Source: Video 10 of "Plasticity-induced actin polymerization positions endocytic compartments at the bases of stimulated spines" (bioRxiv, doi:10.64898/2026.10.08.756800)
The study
The authors culture hippocampal neurons from newborn rats, stimulate single dendritic spines by uncaging glutamate with a 405 nm laser (one pulse every 2 s for 2 min, a protocol used to induce structural plasticity), and track endosomes and lysosomes in the dendrite.

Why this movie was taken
It is one of four matching movies, one per compartment marker, in neurons that also express Tractin, a fluorescent F-actin marker used to relate organelle motion to actin. The Tractin signal is shown in a separate figure. Here the bright spots are lysosomes labelled with LAMP1-mEmerald, in grey on black. Left panel (Pre): before stimulation; right panel (Post): the same dendrite after stimulation. The two recordings play side by side, each with its own clock, from 0 to about 17 s; the stimulation itself is not shown. The small blue circle marks the uncaging site. The white outlines are not explained in the caption. Spinning disk confocal or widefield imaging; the methods give 20 frames per second for spinning disk. Scale bar 5 µm.

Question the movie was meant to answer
How do the number, position and motion of lysosomes in the dendrite compare before and after stimulation, near the uncaging site and farther away?

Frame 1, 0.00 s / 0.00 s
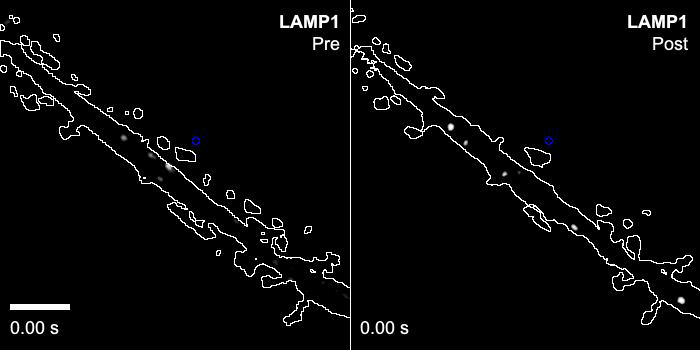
Lysosomes are the degradative end of the endosomal pathway. In dendrites, kinesin and dynein carry them along microtubules of mixed polarity, so each can run either way, pause or reverse. Work in other neurons shows that actin-rich patches, often at spine bases, can stall them, and that activity can position them near synapses, where they may degrade receptors or release proteases that remodel the matrix. Glutamate uncaged at one spine should open NMDA receptors, admit calcium and drive actin assembly. The experiment asks whether that local signal changes lysosome traffic in the adjoining shaft.

The outlines probably trace the dendritic shaft, with the side bumps and detached islands being spines whose thin necks were not captured. Before stimulation, four LAMP1 lysosomes sit close together in the shaft near the uncaging site, the brightest about 3 µm from it, with only faint ones farther along. After stimulation, about six compact, mostly brighter lysosomes are spread along the shaft, and only a faint one lies comparably close. No clear lysosome occupies a spine in either recording. Since lysosomes move continually and focus affects brightness, these two snapshots cannot yet establish recruitment, dispersal or arrest; the tracks must show that.

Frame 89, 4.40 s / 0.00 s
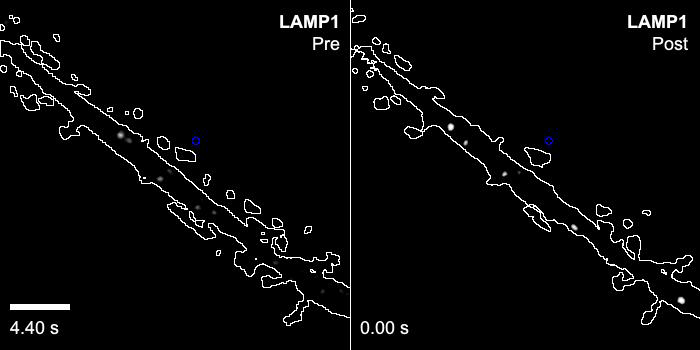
Before stimulation, lysosomes in the same stretch of shaft alternate between long pauses and fast runs, and they run both ways. The brightest one, at the shaft edge about 3 µm from the future uncaging site, stays within about 0.5 µm until 2.3 s, then travels about 2-3 µm/s up the shaft, away from the site, and stops by 3.4 s near another lysosome that keeps within about 1 µm of its place. One near it moves about 5 µm up the shaft within the first second, and at 2.4-3.9 s another runs about 8 µm the same way at 5-6 µm/s. A dimmer one goes the opposite way, down the shaft past the site, at about 3 µm/s. Farther down, two faint lysosomes run up the shaft in tandem at about 2 µm/s.

Such speeds imply motors on microtubules, though mixed polarity means direction cannot identify kinesin or dynein. One lysosome near the opposite edge never moves, so it is probably tethered or without engaged motors. The earlier cluster was therefore a brief coincidence of parked and passing organelles. Actin could have held the bright one, but Tractin is not shown. The Post clock is still at 0.00 s, so its motionless lysosomes are not evidence of arrest.

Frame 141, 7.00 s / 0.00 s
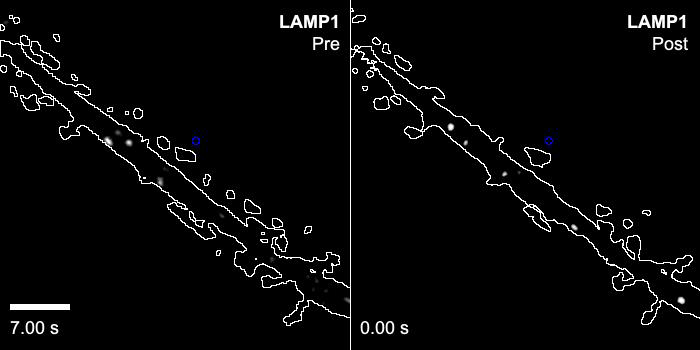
Still before stimulation, lysosomes keep travelling both ways along the shaft, and one joins a parked organelle while another turns back. The leader of the earlier tandem keeps running at up to about 2 µm/s, slows after 5.7 s and, by 6.6-7.0 s, overlaps the lysosome that has not moved near the shaft edge. A second, dim lysosome also stops at the same level of the shaft, about 1 µm to the side. A shared obstacle, such as an actin patch, or a local break in the tracks could hold them, but chance cannot be excluded. The follower stalls about 4 µm short, then from about 6.3 s reverses and runs nearly 2 µm back down the shaft, a switch of dominant motor.

Farther up the shaft, another lysosome comes into view by 5.2 s and moves down it at about 1-2 µm/s, fitting motors on mixed-polarity microtubules. Nearby, the bright lysosome and its neighbour overlap by 4.8 s, then resolve into two by 7.0 s. They probably passed or touched briefly; lasting fusion is unlikely.

Traffic at rest is thus bidirectional and intermittent. Post remains at 0.00 s, so no comparison is possible yet.

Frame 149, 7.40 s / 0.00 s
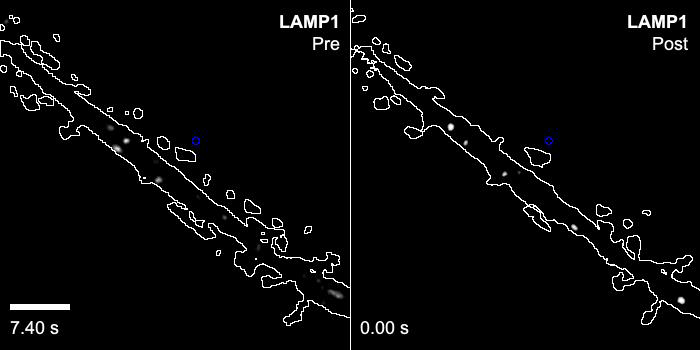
Within 0.4 s of unstimulated traffic, lysosomes in the same stretch of shaft run in opposite directions on what are probably separate microtubules. A bright one near one shaft edge advances at a steady 2.2–2.4 µm/s, toward the part of the shaft beside the site. A fainter one nearer the opposite edge barely moves until 7.2 s, then departs the other way at about 3 µm/s. Between them, a compact lysosome shifts about 0.4 µm and stops, as if its motors engaged only briefly.

Far from the site, a faint lysosome appears to run up the shaft at nearly 4 µm/s, though its dimness makes the match between frames less secure. A longer LAMP1 structure enters behind it in the same direction, and could be a tubular lysosome or two in tandem.

The converged pair stays parked as one compact spot, still consistent with a shared obstacle. The likely follower now creeps onward, away from that pair, which supports a reversal. Post remains at 0.00 s.

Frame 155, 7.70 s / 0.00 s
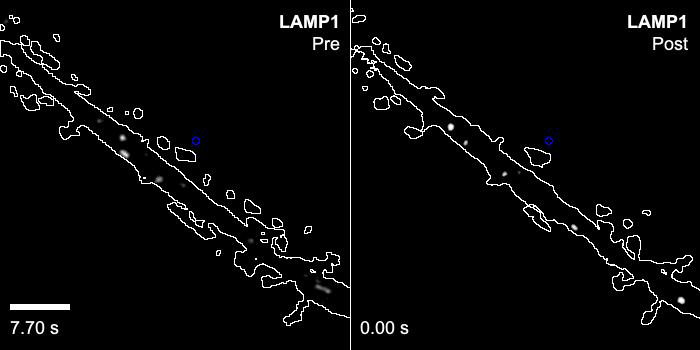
Still before stimulation, motor-driven lysosomes run in both directions at once, and opposing ones pass without stopping each other. The bright lysosome along one shaft edge advances about 0.8 µm, fastest at first, then at about 2 µm/s. The compact one shifts about 0.4 µm the opposite way and nearly stops again. About 1 µm of shaft separates them, so they probably use different microtubules. The faint lysosome that left earlier keeps running at about 3.5 µm/s.

Farther along, a dim lysosome approaches the shaft beside the future site at about 5 µm/s and is still 1.4 µm down the shaft from it, so whether it can run past is not yet known. Another dim one, paused beside the site until about 7.3 s, leaves up the shaft in short steps; the hold there is temporary at least for that organelle. The likely former follower moves the opposite way, then fades from view, perhaps out of focus.

The long LAMP1 structure stays elongated over about 1 µm of travel, more than motion blur should explain. The converged pair remains parked, with the bright lysosome now heading toward it along the same edge, a possible test of a shared obstacle. Post is still at 0.00 s.

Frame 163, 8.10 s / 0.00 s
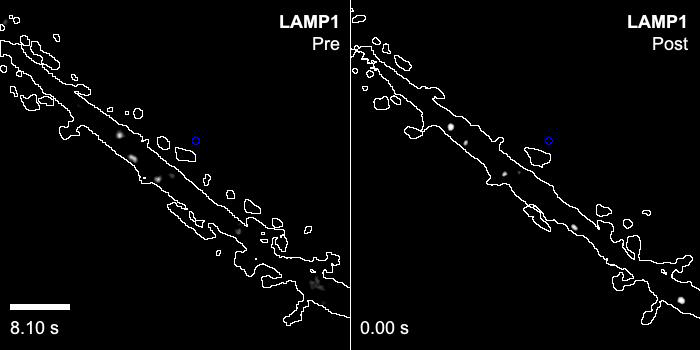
Still at rest, the dendrite's lysosomes now show how varied their motor engagement is from moment to moment. The bright lysosome slows from nearly 3 to about 1 µm/s along the shaft edge while still about 2.5-3 µm short of the converged pair. Contact with those organelles therefore cannot explain the slowing; opposing motors, fewer engaged motors or local crowding could. It looks two-lobed, so it may be two lysosomes moving together.

The faint lysosome that approached at about 5 µm/s slows as it draws level with the parked pair, ending about 1.2 µm from it. It brakes beside the future site, with no organelle resolved directly ahead, so a local feature of the track or of cortical actin could be slowing it. The dim one that had paused beside the site now runs on up the shaft at about 6 µm/s and is lost near the compact lysosome. Farther away, one runs steadily at about 3 µm/s.

The long LAMP1 structure stops, dims and becomes an irregular cluster within about 0.1 s. It probably folded or tilted out of focus, or was several lysosomes separating; fission is unproven. Post remains at 0.00 s.

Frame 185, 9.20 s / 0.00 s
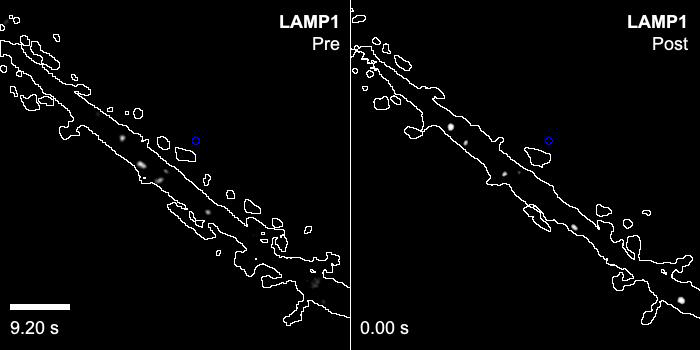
Still unstimulated, the dendrite moves lysosomes at very different rates in the same shaft. A single lysosome runs inward from the distant stretch at a steady 2.7–3 µm/s, slowing to about 2 µm/s only after 9.0 s. That persistence over about 3 µm fits one motor type dominating along a continuous microtubule. By contrast, the bright lysosome almost stalls until 8.3 s, then restarts in the same direction at about 0.7–1.4 µm/s. Its earlier slowing was therefore a pause rather than capture, and it is still about 2 µm short of the parked pair.

The compact lysosome shuttles less than 0.5 µm back and forth, as expected if opposing motors alternate or a loose tether restrains it. The faint lysosome beside the pair creeps about 0.5 µm, then nearly stops.

The distant LAMP1 cluster stays irregular and roughly in place for a second, making momentary tilting of a moving tubule less likely. Post remains at 0.00 s.

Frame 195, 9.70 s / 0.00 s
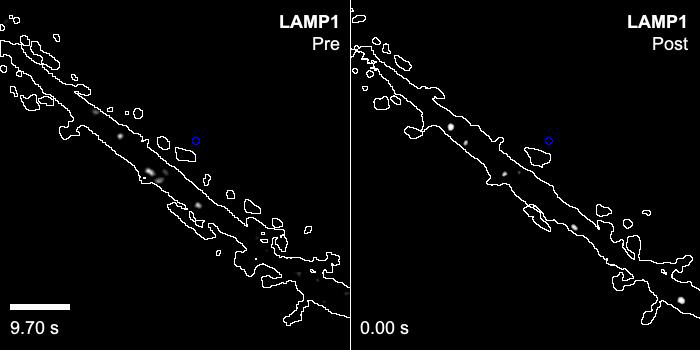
The dendrite is still unstimulated, and its lysosomes keep switching speed without meeting another organelle. The bright one resumes at nearly 2 µm/s, then probably slows after 9.6 s, about 1.1 µm short of the parked pair. The pair and its faint neighbour stay put, so three sets of lysosomes now lie within about 1.3 µm of each other. Resting traffic alone can therefore build a local cluster, and similar clustering in Post would not by itself show recruitment. Whether the bright one stops there will test the shared-obstacle idea.

The inward runner drops to about 1.2 µm/s, then recovers to about 2.5 µm/s, fitting a brief motor tug-of-war or drag. The compact lysosome drifts only about 0.25 µm. A dim one near the opposite edge brightens almost in place, probably rising into focus.

The distant LAMP1 cluster breaks into faint separate spots, one apparently moving inward. This favours several lysosomes dispersing, though fission remains possible. Post remains at 0.00 s.

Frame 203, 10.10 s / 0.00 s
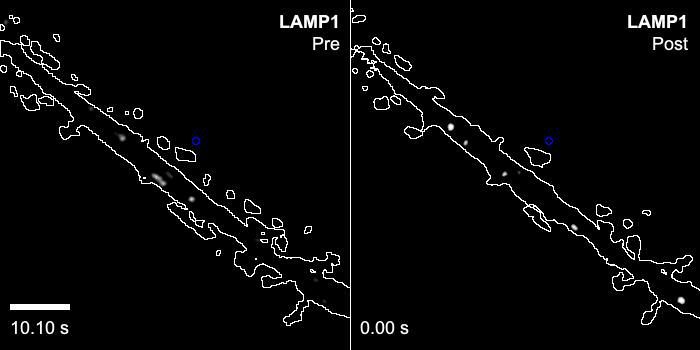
The dendrite's parked lysosomes are still capable of moving before stimulation. The bright lysosome barely moves until 9.9 s, then runs at about 2-3 µm/s and closes to within about 0.7 µm of the converged pair, so their images nearly join. As it approaches, the pair shifts about 0.4 µm in the same direction. A push, a shared tether or the pair's own motors re-engaging could each explain this. The obstacle there is therefore yielding or was only a pause, which weakens the idea of a firm block. The faint neighbour and the compact lysosome also shift slightly the same way, so small local movement of the shaft may contribute.

Drift cannot explain everything: the inward runner travels the opposite way at about 2 µm/s, and the dim lysosome near the opposite edge moves up the shaft and fades, probably leaving focus. A very dim spot appears to run down the shaft toward the compact lysosome at about 8 µm/s just before that lysosome shows a short, faint tail at 10.1 s. The tail is therefore more likely a second lysosome catching up than a tubule. Post remains at 0.00 s.

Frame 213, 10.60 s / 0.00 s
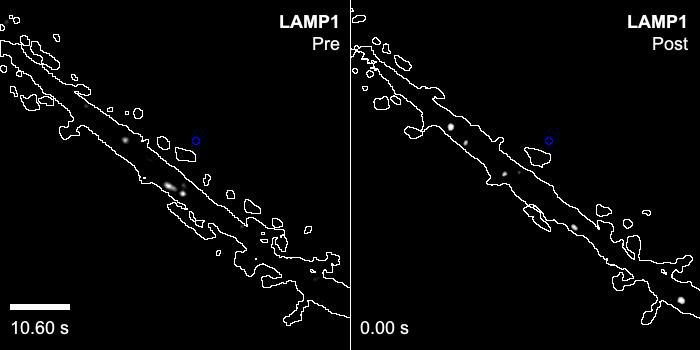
Still before stimulation, the dendrite releases its parked group of lysosomes. At least one member of the converged pair moves off down the shaft at about 2.5-3 µm/s just ahead of the bright lysosome, and by 10.6 s the two form one elongated group. Overlap alone would look like this, so fusion is not shown. Their faint neighbour moves the same way, faster at first and slowing by 10.6 s. These runs of more than 1 µm imply engaged motors, perhaps with linked organelles. Whatever held the pair for several seconds was therefore temporary, and a permanent track break is unlikely.

The inward runner, a bright compact lysosome, comes up the shaft against this flow at about 2 µm/s and closes to just over 1 µm from the group, so general shaft drift cannot explain the movement. A cluster is again forming from moving traffic alone.

The compact lysosome farther up shifts only about 0.5 µm. Its tail disappears, then a dim spot emerges ahead of it and runs on down the shaft at about 7 µm/s over several consecutive frames. The tail was thus probably a second lysosome overtaking it, on a fast burst for dendritic motors. Post remains at 0.00 s.

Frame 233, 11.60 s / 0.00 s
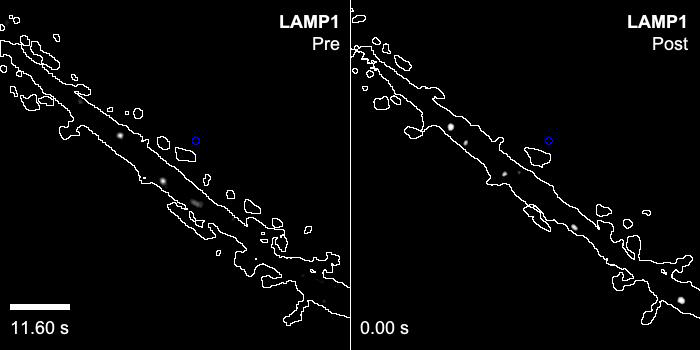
Two opposing streams of lysosomes pass through each other in the resting shaft, and the cluster dissolves in under a second. The inward runner, bright and compact, overlaps the elongated group at about 10.7-11.0 s, then carries on up the shaft at roughly 2 µm/s. The dimmer, elongated group, probably the bright lysosome with part of the former pair, continues the other way at about 2.5-3 µm/s, leaving them more than 3 µm apart. The matching speeds before and after favour passage on separate microtubules, without capture or lasting fusion. Exchanged identities or a brief membrane contact cannot be excluded while they overlap. The group's dimming probably reflects focus or spreading.

Not every parked organelle left. At 10.9-11.1 s a dim lysosome remains close to where the pair had been held, before the runner's image covers it. The release was therefore organelle by organelle, as expected if each has its own motors or tether.

The shuttling lysosome drifts briefly down the shaft, then turns and moves about 0.8 µm up it, fastest after 11.4 s, so any tether is loose. Post remains at 0.00 s.

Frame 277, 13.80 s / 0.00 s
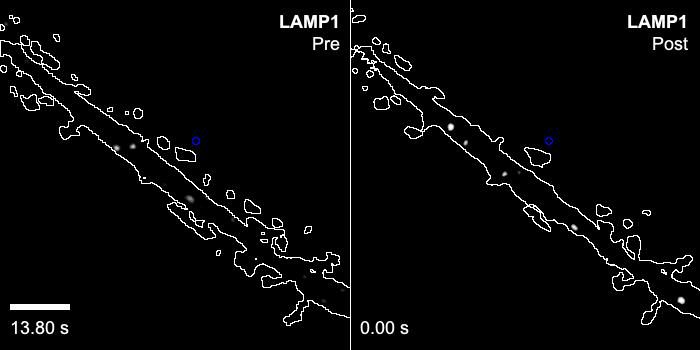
Still unstimulated, the dendrite carries one lysosome persistently while others reverse or pause. The inward runner covers about 4.7 µm up the shaft at about 1.7-2.8 µm/s, halting only for about 0.2 s near 12.4 s, as expected if one motor type dominates. From 11.7 s the dim lysosome that stayed behind when the pair was released shows again behind it, in the same place and motionless. It was there before the runner passed, so overlap explains its return without fission.

The shuttling lysosome turns back down the shaft by 12.0 s, keeps within about 0.4 µm until 13.0 s, then runs about 1.1 µm as the runner passes less than 1 µm to its side. Neither captures the other, which again fits separate microtubules.

The elongated group continues down the shaft until about 12.4 s, then reverses, at about 4 µm/s at first and 1-2 µm/s afterward. A switch of dominant motor would explain this, unless another lysosome replaced it while it was dim. Its recovered brightness suggests that the earlier dimming was mainly a focus effect. Post remains at 0.00 s.

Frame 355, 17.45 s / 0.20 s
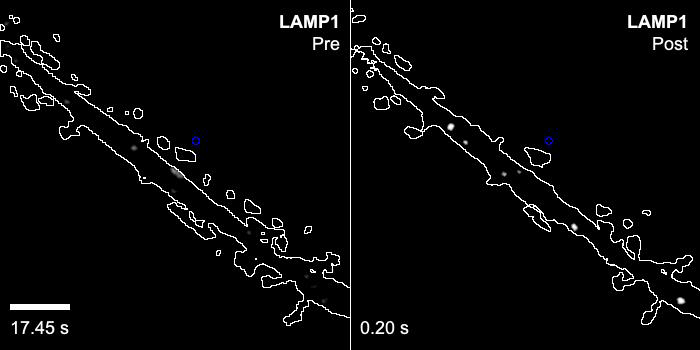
The resting recording closes with runs, a probable crossing and new pauses. The inward runner accelerates from about 1.5 to nearly 3 µm/s up the shaft, then slows and dims after 16.0 s. At 16.6-16.8 s a second dim lysosome comes down the shaft toward it; they overlap, and afterward one clear spot moves about 1.3 µm back down before stopping. Most simply the two passed, the runner fading from focus, but a reversal while they touched would look the same. The shuttling lysosome stays within about 0.6 µm.

The elongated group turns down the shaft again at about 14.0 s, dims after 14.6 s and is still traceable until about 15.8 s, so it had not stopped or vanished at once. Meanwhile a separate elongated LAMP1 structure, already faintly present along the opposite edge by 14.3 s, moves up at about 1-1.5 µm/s, brightens and nearly stops about 3 µm from the site. A bright lysosome parked there at the start, so shaft beside the site may already favour pausing, perhaps through local actin or track ends.

Post has now started. Over 0.20 s its lysosomes keep their positions, whereas a 2 µm/s run would cover 0.4 µm. Resting pauses last far longer than this, so it does not yet show arrest.

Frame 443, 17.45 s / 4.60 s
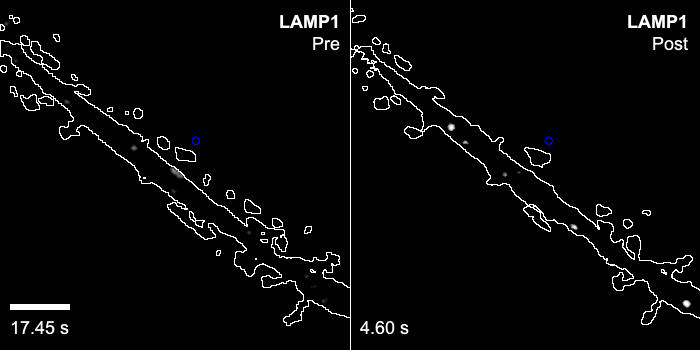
After stimulation, the dendrite's lysosomes have almost stopped travelling. Over 4.4 s, five of the six stay within about 0.1-0.2 µm of where they started, and no new one is seen running through the shaft. At rest, a similar stretch of time included several runs of microns. A single resting lysosome could park this long, but a shared pause is harder to put down to chance.

The immobility includes lysosomes about 7-8 µm from the site on both sides, so a trap at the stimulated spine's base cannot explain it alone. Spreading calcium could disengage motors, or actin could build up along the shaft; widespread stress from the 405 nm light is another possibility.

The exception lies about 17 µm away. It wobbles within about 0.3 µm, then at 3.6-3.8 s jumps about 0.6 µm down the shaft, mostly within a tenth of a second, and by 4.6 s has begun to slip back. The jump is as fast as a resting run but very short, as if motors pulled briefly against a loose tether. The dim lysosome nearest the site, about 3.6 µm away, fades in place, probably from focus or bleaching, so recruitment is not evident.

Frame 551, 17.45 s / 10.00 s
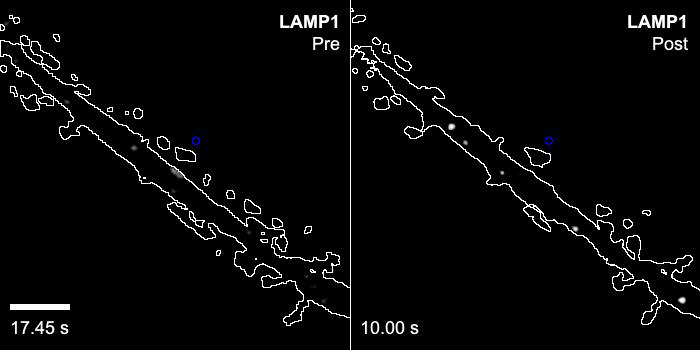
The stimulated dendrite still holds its lysosomes nearly in place, and the arrest has now lasted about 10 s. The two up the shaft, about 7-8 µm from the site, do not measurably move, and no lysosome travels microns, although at 2-3 µm/s one would need only a few seconds to cross the stretch around the site.

The arrest is not rigid. The distant lysosome slips about 0.5 µm back up the shaft by 5.1 s, nearly to where it began, then stays there. That return fits an elastic tether, or brief opposing motor pulls, better than sustained transport. Between 7.4 and 8.6 s another, about 4-5 µm from the site, drifts about 0.4 µm up the shaft and stays near its new place, while one farther down creeps about 0.3 µm the other way, so drift of the whole shaft cannot explain both. Confinement by actin with motors weakly engaged is plausible, but unproven without Tractin.

The dim lysosome nearest the site fades and reappears in place, making bleaching an unlikely cause of its earlier fading; focus fits better.

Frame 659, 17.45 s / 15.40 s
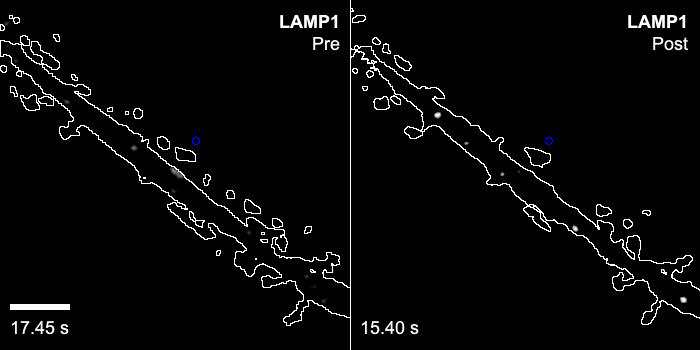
The stimulated dendrite can still transport a lysosome, so its arrest is not absolute. The brightest lysosome up the shaft holds still until about 12.5 s, then moves about 1.5 µm farther up, at roughly 0.4 µm/s at first and about 1 µm/s in the last half second, increasing its distance from the uncaging site from about 8 to 9.5 µm. Its nearest neighbour stays within about 0.2 µm, which rules out shaft drift and any rigid link between them.

A one-way run this long favours motors on a usable microtubule, so complete track loss or ATP depletion is unlikely. It remains slower than the usual 2-3 µm/s at rest; drag from actin, or weakly or intermittently engaged motors, could explain that. One mover cannot show whether transport is recovering or whether distance from the site matters.

The other lysosomes stay confined, including the distant one that slipped earlier. The one 4-5 µm from the site springs back about 0.25 µm at 11.0-11.2 s to where it began, again as if tethered. The dim one nearest the site keeps reappearing in place without gaining company, so recruitment is still not evident.

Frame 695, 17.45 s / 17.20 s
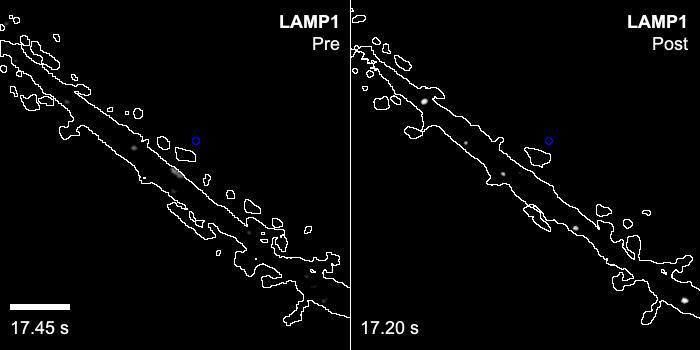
The stimulated dendrite keeps one lysosome moving to the end of the recording while the others stay held. The bright lysosome up the shaft travels another 1.6 µm, at about 0.75 µm/s, then hesitates for about 0.2-0.3 s near 16.0 s and resumes at about 1.1 µm/s, ending about 11 µm from the uncaging site. It has now run about 3 µm one way, a strong sign of motor transport, and its final speed matches the slower runs at rest. This weakens a lasting general motor slowdown; probably the motor balance or a restraint changed on this organelle alone. It passes a side protrusion without being captured.

The other lysosomes stay within about 0.1-0.2 µm, and the faint one nearest the site again fades and reappears in place. Stimulation was thus followed by mostly confined lysosomes, near and far, without accumulation at the site. Calcium-dependent motor release or actin confinement remains possible, but one dendrite, without Tractin or an unstimulated repeat, cannot distinguish these from light stress or chance.

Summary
Dendritic lysosomes travel on microtubules of mixed polarity, and probably switch between running, pausing and reversing as motor engagement and tethering change. Before stimulation (Pre 0-17.45 s), LAMP1 lysosomes moved both ways through the shaft, often at 2-3 µm/s and in bursts above 5 µm/s, with at least ten runs longer than 2 µm. Opposing streams crossed without lasting capture, as at 10.7-11.0 s. A group parked for several seconds was partly released by 10.6 s, and another lysosome ran about 4.7 µm between 11.6 and 13.8 s. Resting clusters were thus temporary meetings of moving and paused organelles.

After stimulation (Post 0-17.20 s), most of the six visible lysosomes stayed within a few tenths of a micron. One about 17 µm from the site jumped roughly 0.6 µm at 3.6-3.8 s and returned by 5.1 s. One up the shaft held still until about 12.5 s, then ran about 3 µm away from the site, reaching about 1.1 µm/s. Transport was therefore sparse but not abolished. Its cause remains unknown, because neither calcium nor actin is shown.

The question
Partly. Motion differs most clearly: Pre 7.70, 10.10 and 17.45 s show lysosomes repeatedly rearranged, whereas Post 0.20 and 17.20 s show nearly unchanged positions except for one runner. Arrest occurs both near the site (about 3.6-5 µm) and farther away (7-17 µm), so this movie alone shows no local zone. In the matching LAMP1 movie from an RFP-expressing neuron (Video 5), four lysosomes within about 6.5 µm of the site also stayed put after stimulation, while all runs lay more than about 7 µm away, which does suggest a local bias. In the mock movie without caged glutamate (Video 6), Rab4 endosomes still ran after the laser, some past the site. Light alone is therefore a less likely cause, although that control marks another compartment.

Position does not show recruitment: no lysosomes gather beside the stimulated spine or clearly enter it, and the runner leaves. About six lysosomes are visible in Post against a similar or slightly larger, fluctuating number in Pre, so no increase is shown.

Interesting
1. A restraint specific to single organelles. One lysosome departs after 12.5 s while its neighbour, initially under 2 µm away, stays; at rest, one member of the parked group also stayed when the others left. Each may have its own motors or tether released. The difference is clear, the mechanism a guess. In other hippocampal neurons, shaft actin patches block kinesin cargo and myosin Va tethers lysosomes (PMC6669925). Image F-actin and myosin Va alongside LAMP1, and depolymerize actin.

2. Loss of elongated and dim, mobile LAMP1 structures. Pre contains both (7.70, 10.10 s), whereas Post shows mostly compact spots. Stimulation could stop tubulation or immobilize a transport-competent subset, but focus or display scaling could hide dim movers. Confidence is low. Compare raw intensities in volume recordings, with a pH or protease-activity reporter.

3. A pausing place beside the site before any stimulation. About six times in Pre a lysosome halted within roughly 1 µm, along the shaft, of the site's level, on either shaft edge or midway, for one to ten seconds; others ran straight past. Actin patches or microtubule ends at this spine's base could do this, and lysosomes found there later would then not prove recruitment. Confidence is moderate, since identities blur when spots overlap. Map pauses over many minutes against Tractin and microtubule plus-end markers.

